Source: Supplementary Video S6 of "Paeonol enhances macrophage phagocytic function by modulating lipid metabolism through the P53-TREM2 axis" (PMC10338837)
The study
The authors work with RAW264.7 mouse macrophage-like cells in culture and ask how P53, the surface receptor TREM2 and the plant compound paeonol relate to lipid metabolism and to the uptake of particles. They compare untreated cells, cells given LPS (0.2 µg/mL) for 3 days, and cells given LPS plus paeonol (600 nM) for 3 days, in normal and CRISPR-Cas9 knockout lines.

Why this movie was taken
It shows TREM2-knockout cells in the paeonol group (the text says only "paeonol"; by the study design this should be LPS plus paeonol). Fluorescent bioparticles, most likely green zymosan (pHrodo Green in the matching figure), were added and filming began immediately on a confocal microscope. The view is a single panel, mainly a grey transmitted-light image; any green would be the bioparticles. One image every 5 s for 30 min (360 frames). Scale bar 5 µm; no printed clock.

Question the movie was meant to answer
How do TREM2-knockout macrophages given this treatment behave towards nearby bioparticles over 30 min?

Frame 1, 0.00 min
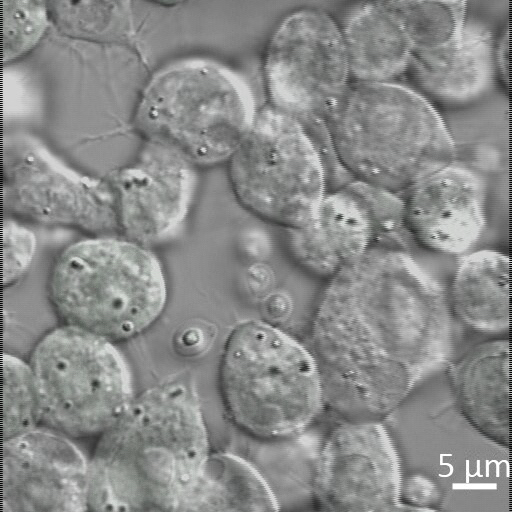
These are RAW264.7 macrophages, cells that normally probe their surroundings with filopodia and ruffles, bind particles through surface receptors, and push actin-driven membrane around them to form a phagosome that later acidifies. Zymosan, a yeast cell-wall particle, is recognised by several receptors at once, including Dectin-1, the mannose receptor, complement receptor 3 and TLR2/6 (PMC4502309). TREM2 signals through Syk and supports engulfment in other macrophages; without it, human iPSC-derived macrophages took up about 60% less dead-neuron material (PMC7667762). Its knockout here asks how much uptake survives without it under this treatment.

At the start, the cells are crowded and mostly rounded, about 10–13 µm across, with many touching their neighbours. A few are more spread or elongated, and fine branched processes reach across the bare substrate at the upper left; these could be exploring filopodia or retraction fibres left by earlier movement. Many cells hold refractile granules of about 1 µm or less, probably lipid droplets or vesicles, though transmitted light cannot identify them.

In the central gap lie several free, round bodies of 3–4 µm, the right size for zymosan. The sharpest already carries a faint particle-shaped fluorescence, which marks it as a bioparticle and shows that the label glows weakly even outside an acidic compartment. The signal across some cells is diffuse instead. No cell has visibly formed a cup around these bodies; the nearest macrophages have smooth, rounded margins.

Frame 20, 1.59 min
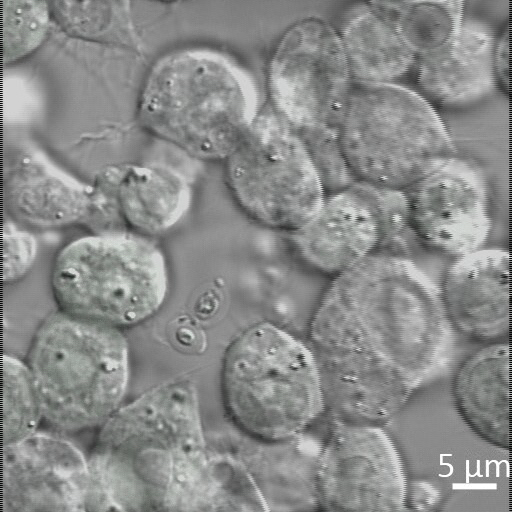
Contact between particles and macrophages is still left to chance: the bodies move passively and the cells have not yet reached for them. A second body appears out of focus above the gap at about 0.5 min, then comes into focus beside the first by 0.84 min, as expected of a particle sinking from the medium. It is oval with a small bud-like knob, which strengthens the case for yeast-derived zymosan. The cluster of three further into the gap blurs while this pair stays sharp, so those bodies have probably lifted or drifted rather than been taken up.

The macrophages are alive and active inside. Their granules change position within a minute or two, probably through motor transport and cytoplasmic flow, and some outlines remodel slightly. The pointed cell below the gap has a fine process at its tip, but it does not hold a particle. I see no phagocytic cup, and the only particle-shaped fluorescence is the faint glow of the free pair, with none inside a cell. Ninety seconds is too short to blame this on TREM2 loss, since receptor binding has to come first.

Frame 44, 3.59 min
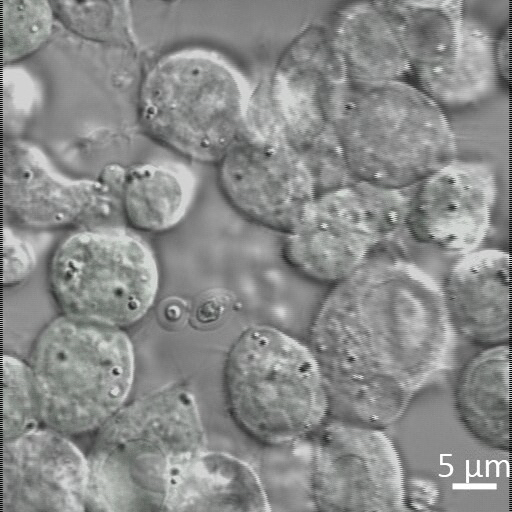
A linked pair of bioparticles has swung round until one member lies almost against a macrophage, but no cell is yet engulfing it. The smaller, round body tips out of focus from about 1.9 to 2.6 min, returns by 2.9 min, then sweeps roughly 2.5 µm in 20 s to lie just beside the rounded macrophage's margin. The oval body and its knob turn with it, so they probably stick together as a clump. Such back-and-forth turning fits thermal motion or fluid flow. Fine processes run nearby, and macrophage filopodia can tether particles in other studies, but none clearly grips this pair.

The macrophage facing the pair keeps a smooth edge, with no cup or ruffle. The pair's faint fluorescence stays outside the cells, and no fluorescent particle stands out within one. Elsewhere the cells remain motile: the crowded group across the gap reshapes and broadens, and granules keep shifting. Their cytoskeleton is therefore working; what is missing so far is a visible engulfment response, though near-contact is too recent to judge a TREM2 defect.

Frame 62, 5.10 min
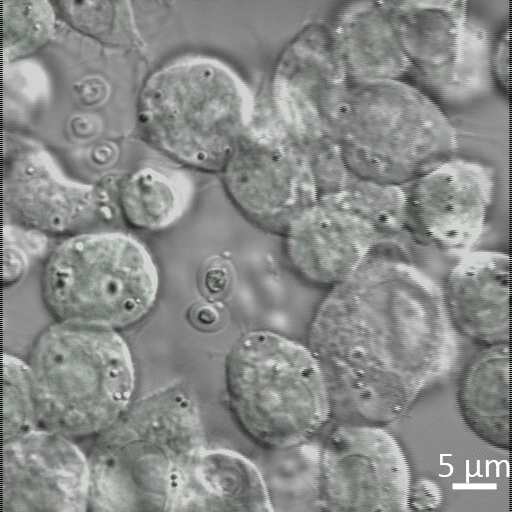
The near-contact ended without capture, so the macrophage had not formed a hold strong enough to keep the particles. The linked pair stays joined but swings upright, turning most between about 4.35 and 4.6 min, then drifts inward; its smaller body ends nearly 4 µm from where it lay beside the rounded macrophage. That cell never raised a cup or ruffle. A brief touch may never have engaged Dectin-1 or TLR2, so the escape says little about TREM2.

Meanwhile, three more probable bioparticles come into focus one after another from about 4.1 to 4.9 min, in the space between the elongated cell and the large rounded macrophage. They were probably sinking from the medium, although a small focus shift could contribute. The lowest now lies within a few micrometres of the elongated cell's granule-rich end and near a fine process, which has become fainter through retraction or defocus. None is visibly gripped, and the pair's faint fluorescence remains outside the cells.

At the lower margin, a macrophage that had held a smooth, round compartment of about 2.5 µm now shows a larger, irregular compartment with a body inside it, from about 4.4 min. A remodelling vacuole or earlier cargo turning into focus is possible; no entry is seen.

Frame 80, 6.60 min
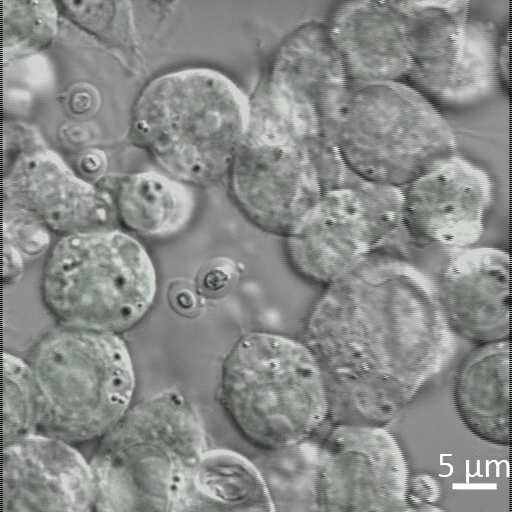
The elongated macrophage and the lowest bioparticle have closed on each other from both sides, making this the closest approach so far. The cell's concave flank fills out, most clearly after about 6.1 min, as cytoplasm and cortex probably push forward, while the particle shifts roughly 2 µm toward it and now lies against or just above the edge. The two particles beyond it shift the same way, so passive drift explains its approach better than pulling by a filopodium. No cup rises around it, and overlap at different heights could mimic contact.

The large rounded macrophage is also remodelling: its lower margin loosens, its near corner draws out toward a fine process, and a thin projection appears beside it from about 5.85 min, then fades by 6.6 min. TREM2 loss has therefore not stopped protrusion.

The lower-margin macrophage's compartment sharpens into a folded body nearly 6 µm across by 6.6 min, too large for a single zymosan particle here; an engulfed dying cell, a large vacuole or an irregular nucleus are possible.

The linked pair swings its smaller body back toward its former neighbour, still without clear contact. No fluorescent particle stands out inside a cell.

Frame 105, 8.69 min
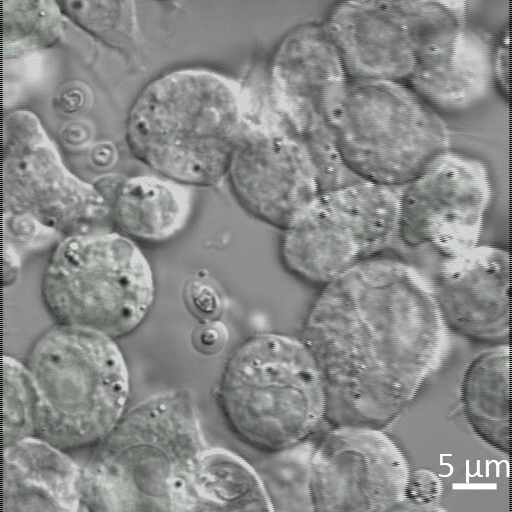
The closest approach so far has come apart, so the elongated macrophage had not secured the lowest bioparticle. The particle has shifted nearly 2 µm off the cell's edge, while the top one of the trio moved slightly the other way and the middle one stayed put. They now move independently, which fits thermal wandering better than a shared current or filopodia reeling them in.

The elongated macrophage is still protruding: from about 7.3 min its far end swells into a broad, smooth lobe alongside the trio, probably through actin-driven spreading and cytoplasmic flow. The lobe wraps nothing, so it may be ordinary motility rather than a phagocytic response. The large rounded macrophage has pulled in its drawn-out corner and smoothed its margin, so that protrusion was temporary.

The linked pair, still joined, swings away from its old neighbour, fastest after about 8 min, and its smaller body now lies roughly 2 µm from the rounded macrophage across the gap. That cell raises no cup, and no fluorescent particle stands out inside a cell.

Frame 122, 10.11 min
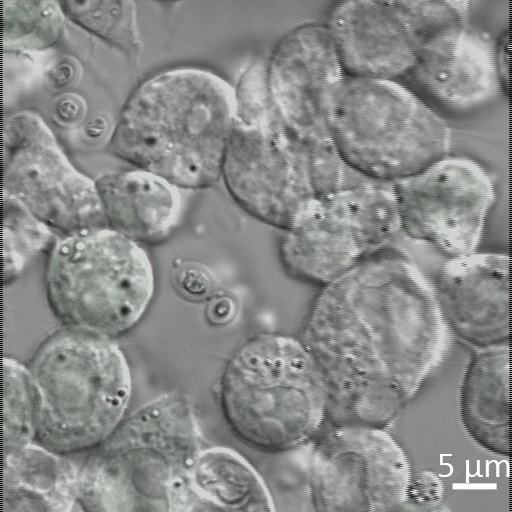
The large rounded macrophage is protruding again, this time beside the trio. From about 9.4 min its near flank draws out roughly 2 µm into a blunt corner, ending about 1 µm from the lowest bioparticle. Actin-driven extension or cytoplasmic flow probably drives this, but no cup forms, and the same cell drew out and withdrew a corner earlier, so it may not be responding to the particle.

The trio moves away from the elongated macrophage together, by about 3 µm, mostly after 9.6 min. This weakens my earlier case for purely independent wandering; a shared current now seems likely, or pushing by moving cells.

The linked pair swings its smaller body toward its old neighbour by 9.4 min, then back past upright, still untethered. At the left margin, another macrophage spreads over the place where a small round body lay; engulfment, overlap and focus cannot be distinguished here. No fluorescent particle stands out inside a cell, so protrusion continues without demonstrated uptake.

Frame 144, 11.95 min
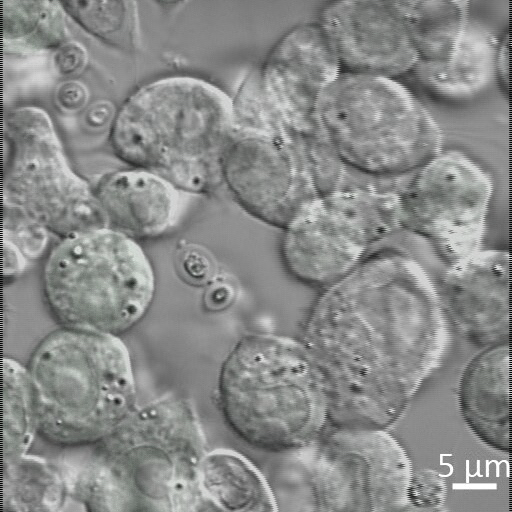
The particles are now being carried rather than captured. The trio moves about 1.5 µm further from the elongated macrophage, mostly by 11.4 min, while the linked pair turns upright by 11.0 min, swings back, then drifts nearly 2 µm the same way, mainly later. Nearby rounded cells hold their places, so the stage has not shifted; flow or thermal motion seems likely, though the different timing argues against one simple current.

The macrophages keep reshaping without closing on them. The large rounded cell withdraws the blunt corner it had raised beside the lowest particle, a second extend-and-retract cycle, which suggests exploratory motility rather than a stalled cup. The elongated cell's lobe narrows. Across the gap, a polygonal cell draws in and rounds its upper part, loosening from its neighbour, probably through cortical contraction.

At the left margin, the spread cell edge gives way to rounded, bright-rimmed bodies; blebs, vacuoles or particles are all possible. The lowest trio member glows faintly at times, like the pair, which supports its being a bioparticle, but it does so outside the cells. Uptake remains undemonstrated at 12 min.

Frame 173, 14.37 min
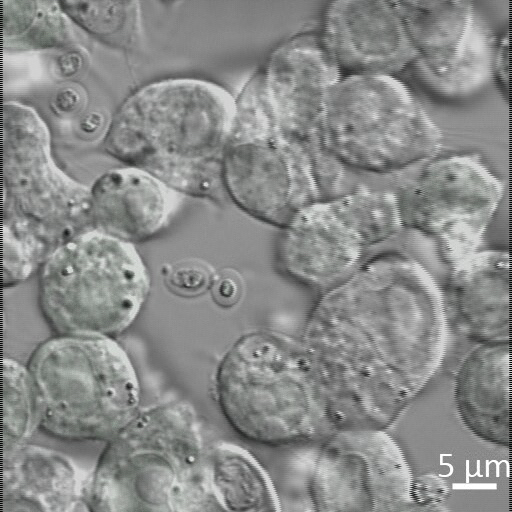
The bioparticles still reach macrophages only by passive motion, and the cells do not yet hold them. The linked pair rocks rather than travels: it turns toward horizontal by 12.8 min, tips back by 13.2, then swings past horizontal. Around 14.0 min this brings the oval body's knob within about 1 µm of the large-granuled, rounded macrophage, but by 14.4 min it has swung away again. That cell raises no cup, and such reversals suggest the pair is untethered.

The large rounded macrophage again draws out its near corner, by about 1 µm, as the trio drifts slightly back toward it and the elongated cell. This third small extension fits repeated exploratory motility, though a weak response to the nearby particle remains possible. Its opposite side keeps a fine, flexing process in the central gap, well short of the linked pair.

At the left margin, the bright-rimmed bodies merge into a broader cell outline, which favours blebs or vacuoles over particles. No fluorescent particle stands out inside a cell.

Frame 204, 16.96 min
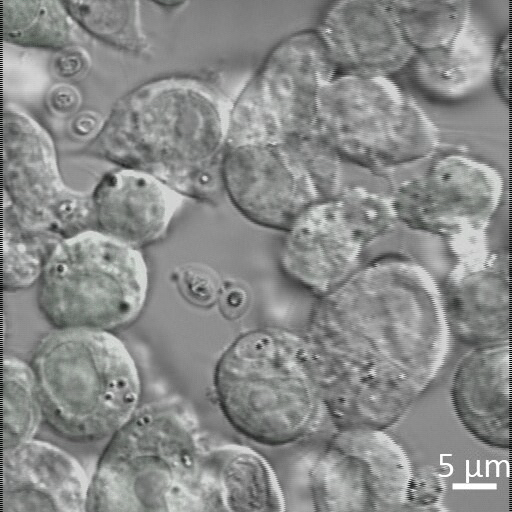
The large rounded macrophage protrudes toward the trio a fourth time, now sending out a tapered process rather than a blunt corner. The corner advances slowly until about 16.1 min, then reaches furthest by 17.0 min, some 2 µm out in all, and its tip passes just below the lowest bioparticle. Actin assembly probably drives this. The cell extends alongside the particle rather than around it, so exploration still fits better than a phagocytic cup, although repeated protrusion here makes a local response more plausible. A round compartment of about 3 µm in this corner, visible until 15.2 min, becomes hard to see by 15.7 min; it could be a vacuole, and no entry was seen.

Across the gap, the polygonal macrophage keeps rounding its upper part, while its lower end becomes a bright, ragged neck from about 16.5 min, probably ruffling or retracting membrane. The linked pair swings steeply by 15.2 min and back to a slant, still untethered. No fluorescent particle stands out inside a cell.

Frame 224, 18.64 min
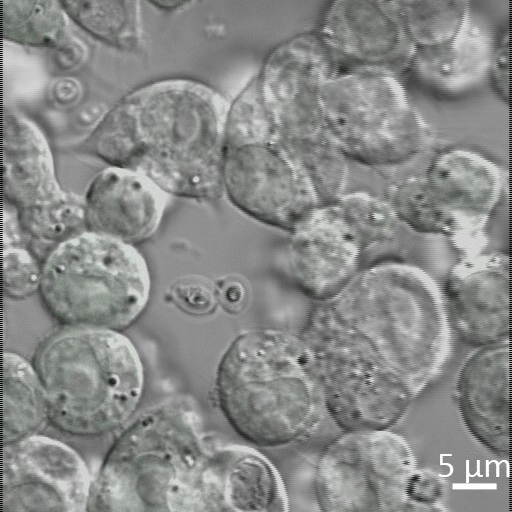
The large rounded macrophage turns its tapered process into a broader wedge without capturing the particle beside it. Cytoplasm seems to fill the process from behind, and the cell's opposite side fills out as its fine process shortens, mostly by 17.8 min, so this looks like general spreading. The lowest bioparticle stays sharp until about 17.5 min, then blurs and shifts roughly 1 µm along the flank, probably lifting off the focal plane. It is still outside at 18.6 min, so a faint round outline now in the wedge is more likely a vacuole than this particle.

The trio's top member also blurs and moves about 1 µm toward macrophages at the upper margin, where contact cannot be judged. The linked pair swings past horizontal by 17.8 min, then back, remaining untethered. Small rod-like bodies, debris or perhaps bacteria, drift several micrometres within 20 s, showing how readily the medium moves loose objects. No fluorescent particle stands out inside a cell.

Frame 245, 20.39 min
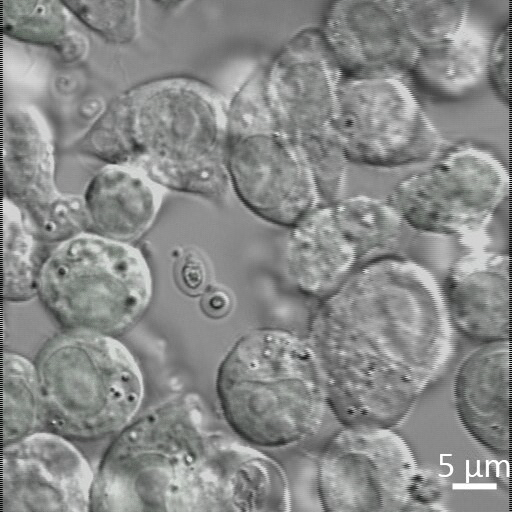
The macrophages keep reshaping, but none captures a visible particle. The large rounded macrophage holds its wedge, in which a round outline of about 3 µm stands out around 19.55 min. The trio's lowest bioparticle is still outside at that moment and is sharp again by 20.4 min, less than 1 µm further from the cell. This strengthens the case that the outline is a vacuole rather than this particle, though a particle taken up before filming cannot be excluded.

Across the gap, the polygonal macrophage reverses its rounding. Between about 19.5 and 20.1 min its round upper part and granular side lobe merge into one broad oval, probably as cortical tension relaxes and cytoplasm flows in. Its ragged neck persists.

The linked pair tips past horizontal by 19.2 min, then swings steeply the other way by 20.4 min, still joined and untethered. A bright oval body is also emerging at the shoulder of the pointed macrophage below the gap, where loose membrane was seen before; a settling particle or a membrane bleb would look alike at this focus. No fluorescent particle inside a cell gives a sign of acidified cargo.

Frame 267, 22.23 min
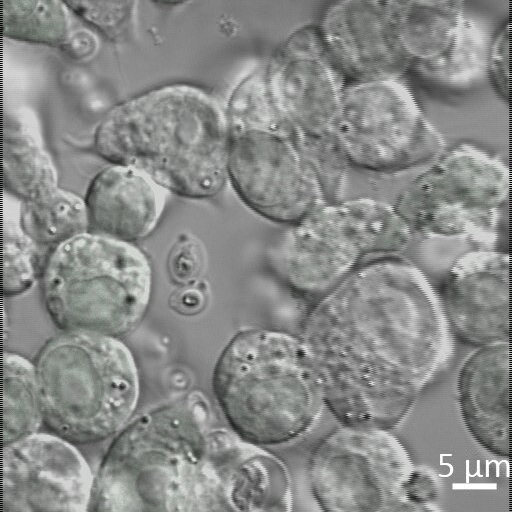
The large rounded macrophage withdraws its wedge from beside the trio without a captured particle. Its broad front pulls back by about 2 µm, mostly after 21.0 min, and leaves a fine, curved process, probably a retraction fibre anchored where the wedge had adhered. Actomyosin contraction and loss of adhesion likely drive this. The withdrawal again favours exploratory protrusion over a developing cup. The trio's lowest bioparticle blurs from about 21.0 min but stays visible outside the cell, so it has probably risen. The round outline in the wedge fades too, through movement or defocus.

The pointed macrophage below the gap gains close neighbours: the oval body at its shoulder sharpens by about 21 min and a round one comes into focus just beyond it by 21.5 min. Both are particle-sized, yet the cell raises no cup.

The elongated macrophage swells its granule-rich end into a smooth lobe about 7 µm across, from 21.3 min, as cytoplasm probably flows into it; no particle enters. Across the gap, the polygonal cell's ragged neck loosens and breaks up, suggesting it is reshaping its attachment.

The linked pair turns nearly upright by 21.3 min and drifts toward the granular cell, still untethered. No fluorescent particle stands out inside a cell.

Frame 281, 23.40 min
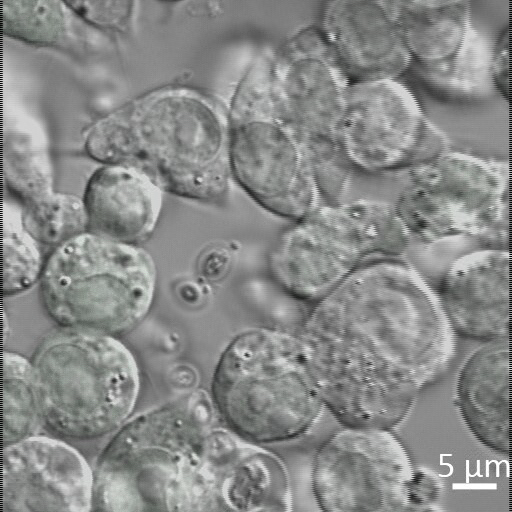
The large rounded macrophage follows its retreat with fine, exploratory projections rather than engulfment. From about 22.8 min its tapered end becomes a small lobe beside the nucleus, and its opposite lower edge thins into a pointed corner, consistent with cytoplasm and cortex redistributing. The nuclear outline sharpens as well, though a slight focus change probably contributes. A slender projection appears along its trio-facing edge by 23.0 min, points toward the blurred lowest bioparticle at 23.2 min, then is mostly drawn back by 23.4 min. The particle shifts less than 1 µm closer; the different focal heights leave tethering unproven, and no cup follows.

The trio's top member fades beside the macrophage at the upper margin and can no longer be distinguished. Defocus, displacement or uptake could explain this, but no entry is visible. The linked pair swings again, its oval body moving about 3 µm away from the granular cell while the smaller body stays nearly in place, so it remains uncaptured. No fluorescent particle stands out inside a cell.

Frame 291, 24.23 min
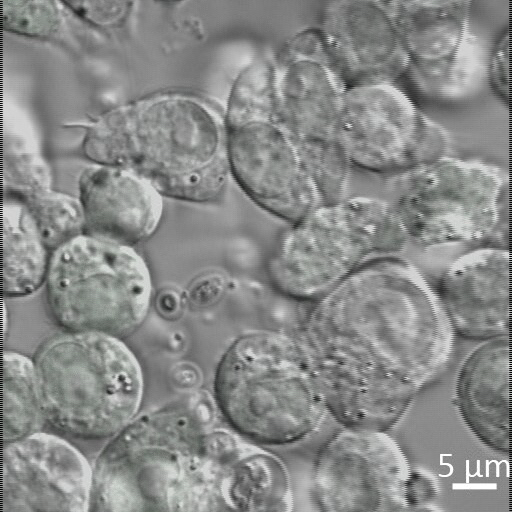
The large rounded macrophage sends out a new, straight filopodium from its tapered end. A short stub at about 23.6 min reaches roughly 3 µm by 24.0 min and then holds, a rate that fits bundled actin polymerising at the tip, although a process swinging into focus could look similar. It points toward the elongated cell and passes below the trio's blurred lowest bioparticle without touching it, so it looks like exploration rather than particle capture. The same cell smooths its pointed lower corner, while the small round macrophage beneath it bulges at its upper edge.

The linked pair drifts back toward the granular macrophage as it tips toward horizontal, bringing the smaller body about 2.5 µm closer, mostly by 24.0 min. It now lies within about 1 µm of that cell, one of its closest approaches, but the macrophage margin stays smooth, with no cup or visible tether. No fluorescent particle stands out inside a cell, so TREM2-knockout cells still protrude here without demonstrated uptake.

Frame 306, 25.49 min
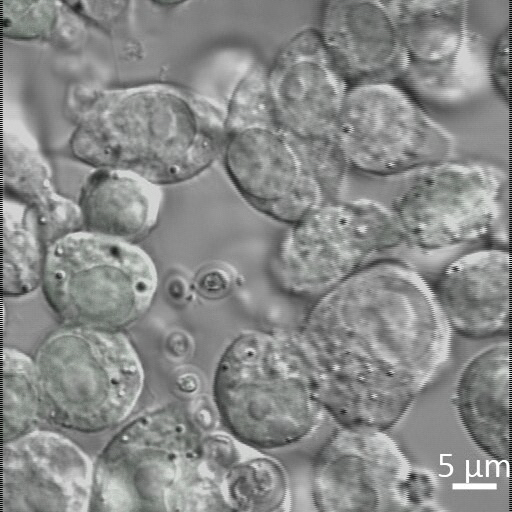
The large rounded macrophage gives up its new filopodium and pushes its body up against the trio's lowest bioparticle. The filopodium shortens by 24.4 min and is gone by 24.65, through retraction or tilting out of focus. The tapered end behind it then fills into a rounded lobe and advances about 1.3 µm, the nucleus moves the same way, and the opposite lower corner rounds up and withdraws by roughly 2 µm. That fits contraction of the rear, with cytoplasm probably pushed forward.

The lowest bioparticle, which had hung as a blurred body over this flank, can be followed to the lobe's upper shoulder, where it comes into focus as a ring against the cell by 25.24–25.49 min. This is the cell's closest association with it yet, and the advancing lobe contributes to the contact as well as the particle's drift. The margin there looks uneven, but overlap at different heights or a bleb could look the same, and no closed cup is resolved.

The linked pair comes closest to the granular macrophage at about 24.5–24.8 min, its rim almost meeting the cell, then moves off by about 1 µm as the oval body tips, so that near-contact also ended without capture. A third body comes into focus beyond the two near the pointed macrophage. No fluorescent particle stands out inside a cell.

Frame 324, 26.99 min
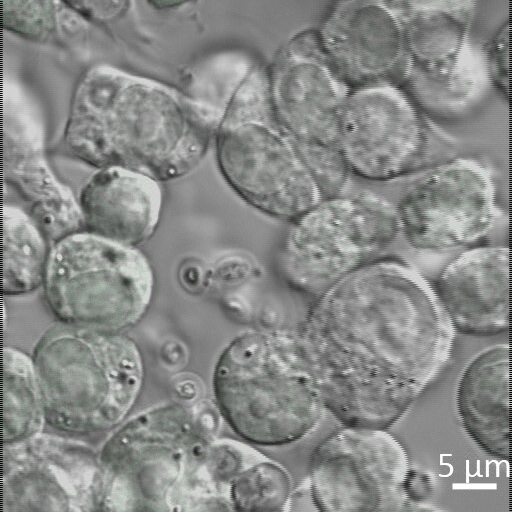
The large rounded macrophage now appears to be engulfing the round body at its shoulder, the best candidate for uptake so far. At 25.49 min the body bulges from the lobe's upper side. From about 25.65 min the cell margin rises around it, and by 25.9 min the outline has passed beyond it, leaving a ring about 3 µm across inside, some 40 s after the first clear contact. It stays there as the front broadens and squares off. The nucleus shifts more than 1 µm the same way and the rear draws in, so uptake and forward movement probably share one actin-driven push.

Membrane spreading over or under the particle could look similar, as could a vacuole-bearing bleb drawn back in; closure is unresolved. If this is uptake, TREM2 is not strictly required here. The ring shows no particle-shaped fluorescence, which is no objection yet, because acidification lags closure in other macrophages.

The lower-margin macrophage offers a weaker second candidate: a round, ring-like body of about 3–4 µm that had bulged at its edge lies beneath a smooth bright margin by 25.9 min. A vacuole or withdrawn bleb would look alike.

The linked pair drifts nearly 2 µm further from the granular macrophage, still free.

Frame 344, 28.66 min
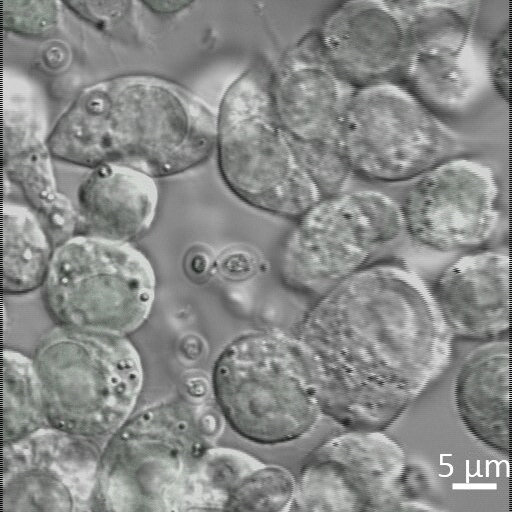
The large rounded macrophage keeps its candidate phagosome while the cell around it changes shape. The squared front collapses by about 27.6 min and the cell becomes a low dome, its side facing the elongated cell drawing out about 2 µm to a point as the cortex and adhesions probably rearrange. The ring shifts with the cell and stays beside the nucleus, so it is carried inside or firmly attached. From 27.8 min a bright core appears in it, much like that of the free bioparticles, which favours a particle over an empty vacuole, though focus could contribute and closure remains unseen.

A free round body of about 3 µm comes into focus outside this cell from 27.8 min. It is probably the trio's top or middle member, since the lowest stayed on this cell's flank until the ring formed. The ring itself shows no fluorescence above the surrounding cytoplasm, so nothing reports acidification.

The linked pair swings toward the granular macrophage by 27.8 min, then back to horizontal and away by more than 3 µm, still untethered.

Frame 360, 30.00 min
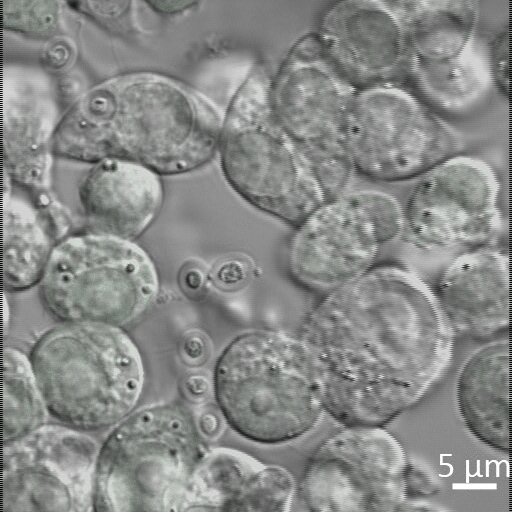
The large rounded macrophage still carries its candidate phagosome as filming ends. The ring, about 3 µm across with a bright core, moves roughly 0.5 µm with the cell, while the nucleus shifts slightly further the same way and the drawn-out point withdraws a little. Staying with the cell through this remodelling favours internalised cargo, although a particle held firmly against the membrane remains possible. Two round bodies, one blurred, still lie outside, as expected if one of the trio has entered.

About four minutes after apparent engulfment, the ring shows no fluorescence above the surrounding cytoplasm, so nothing reports acidification. Closure may be recent or incomplete, maturation slow, or the signal too weak to see.

The linked pair swings back toward the granular macrophage, mostly after 29.6 min, but remains free. Three bodies now line up deeper in the gap; the innermost has stayed beside the pointed macrophage, within about 1.5 µm of where it settled, since about 21 min without a cup rising around it, so it may be bound but not engulfed, or simply trapped. TREM2-knockout cells here therefore protrude and perhaps take up one particle in 30 min. Chance contact also limits uptake, and without matched controls this movie cannot assign it to TREM2 or paeonol.

